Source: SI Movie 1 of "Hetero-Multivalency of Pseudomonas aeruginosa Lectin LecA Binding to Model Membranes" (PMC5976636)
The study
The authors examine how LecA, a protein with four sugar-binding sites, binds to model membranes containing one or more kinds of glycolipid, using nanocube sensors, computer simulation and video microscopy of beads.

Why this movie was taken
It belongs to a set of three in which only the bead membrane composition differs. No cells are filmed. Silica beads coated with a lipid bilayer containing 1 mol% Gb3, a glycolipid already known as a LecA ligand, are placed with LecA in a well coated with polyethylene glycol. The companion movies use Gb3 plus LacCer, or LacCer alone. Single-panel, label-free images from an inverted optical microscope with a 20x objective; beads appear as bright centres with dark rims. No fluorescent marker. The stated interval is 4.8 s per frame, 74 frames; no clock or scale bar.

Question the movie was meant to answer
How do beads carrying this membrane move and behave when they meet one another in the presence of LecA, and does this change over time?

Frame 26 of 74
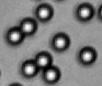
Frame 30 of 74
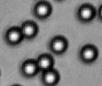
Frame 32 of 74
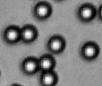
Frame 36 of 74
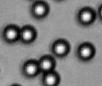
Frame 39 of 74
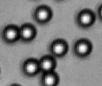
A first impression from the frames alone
Each joint is locked against rolling from its first visible frame, although the membrane is meant to be fluid. By eye, the trimer angle is about 87-88° at first contact and about 88° at the end. The fourth bead's angle to the left-hand bead stays near 143°, and the chain stays near 160-161°. Meanwhile the clusters swing by 10-20°. No relaxation phase appears, so locking takes less than about one frame interval. Linkers anchored to freely diffusing lipids should let a contact patch slide over the bead, as reported for colloids joined by mobile DNA linkers. Inference: LecA may already have crosslinked Gb3 in cis into a slow or lattice-like layer before contact, so the patch forms immobile rather than jamming gradually. Alternatives are a bilayer that is not fluid on the silica, bilayer defects exposing silica, or friction from many bridges. The earlier notes report the rigidity; the added point is that it appears without a delay.

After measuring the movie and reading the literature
Gb3 bead joints lock rigid on contact
In one movie, three of three joints between Gb3-coated beads glued by the lectin LecA held their angle to about one degree from the first frame in which the beads touched, whereas two short-lived bead trios with the weaker lipid LacCer changed shape while their beads stayed at contact distance.

Beads coated with a bilayer containing Gb3 stick together when LecA is present. If the bridges end on drifting lipids, the joint might be expected to bend. The cause cannot be tested here: no movie measures lipid mobility, bridge number, or anything faster than 4.8 s.

What is seen: I tracked every whole bead. Three joints form, at frames 27, 45 and 53, one frame later than the reader's for two. In 3 of 3 the angle in the first bound frame is within 0.2-0.8 deg of its later mean, and 0 of 97 later steps exceed 2 deg. The clusters meanwhile turn by 10-20 deg. Simulated hinges with the same noise show that motion at 1% of free sliding would rarely look this still (4% of runs), so bending is reduced at least about 100-fold. One result goes the other way: pooled, the first-frame angles are slightly off their later means (p about 0.04), so a settling below one degree may exist. All three joints come from two clusters in one movie.

The contrast is the LacCer movie. Two of two usable trimers change angle while both distances stay at contact, with 5 of 10 steps above 3 deg. Half the steps are small, and LacCer bonds break in 22 of 184 steps, so some bending may be breaking and remaking. Gb3 bonds broke in 0 of 247. The mixed-membrane movie formed no usable trimer.

My reading is that many long-lived bridges set within one frame and stop both rolling and sliding. Strong bonds locking and weak ones rolling is known for DNA-coated colloids. The fluid membrane is the puzzle: mobile DNA linkers on bilayer-coated silica give flexible joints, and LecA between Gb3 vesicles is slowed yet mobile. A jammed patch, a layer crosslinked before contact, a bilayer that is not fluid, or simply very slow lectin-bound lipids would each resolve it. The reader's inference of crosslinking before contact is allowed, since LecA was in the well first, but immediate locking at this sampling does not show it.

The paper reports immediate Gb3 sticking and unstable LacCer clusters, aggregation rates of 0.20 and 0.03, and open branched aggregates. I found no measure of joint rigidity. What is left as new is modest: a lectin-glycolipid case on bilayer-coated beads, with onset bounded below 4.8 s. Photobleaching of single beads and faster imaging would decide the cause.

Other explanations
1) LecA crosslinks Gb3 in cis into a slow layer before contact (reader's idea), about 20%. For: lectin is in the well before the beads. Against: LecA on single vesicles is even and more mobile than in the junction; my dilution arithmetic gives about 30 nM tetramer, below the paper's 0.1 uM Kd. Immediate onset does not discriminate at 4.8 s sampling, and the possible small first-frame settling, if real, speaks mildly against it. Deciding test, photobleaching before contact, cannot be run here.
2) Bilayer not fluid on these beads, about 20%, possibly combined with the leading reading. For: fluidity is assumed and I found no FRAP. Against: LacCer joints bend, but weak bonds may roll by breaking, so this barely weighs.
3) Bare-silica or van der Waals sticking at defects, about 4%. Against: without glycolipid k11 is 0.01 vs 0.20 with Gb3, Fig. 4c,d shows dispersal. Those rates do not exclude defect contacts after LecA brings beads together.
4) Artefact (tracking, floor sticking, steric locking), about 1%: clusters rotate, angles are open, same tracker reads large changes in LacCer.

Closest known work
Nearest: PMC4490366 (opened): micrometre DNA-coated colloids usually bind and hardly roll, giving arrested aggregates; rolling returns near melting. Same: strong bonds lock, weak bonds roll. Left as new: a lectin-glycolipid bond on a lipid bilayer, with onset bounded below 4.8 s.
PMC8867909 (opened): bilayer-coated silica with mobile DNA linkers rearranges freely; surface-bound linkers do not. Same bead type, opposite outcome.
PMC5792463 (opened): LecA crosslinks Gb3 giant vesicles; junction LecA is mobile but slower; no joint mechanics.
PMC10339793 (opened): flexible bonds tuned by shape and temperature.
PMC10568703 (opened): simulation of bond rigidity in aggregation.
PMC6371764: not available.

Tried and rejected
Common drift (mean step below 0.1 px; step correlations 0.07, 0.13); floor sticking (clusters rotate); slow creep (slopes 0.03 deg/frame or less); different bead mobility (single-bead MSD 2.7 and 2.5 px2/frame in Movies 2 and 3, 1.4-2.7 in Movie 1). Dropped after re-check: 'about 1000-fold' (only about 100-fold is excluded) and the tight form of the patch-drag estimate. Movie 2: two pair bonds, 0 breaks in 114 steps, but no trimer. Movie 3 contacts at 13-15 px near the lower edge look out of plane and were not used. Searches found no direct precedent for lectin-bridged bilayer-bead joints.

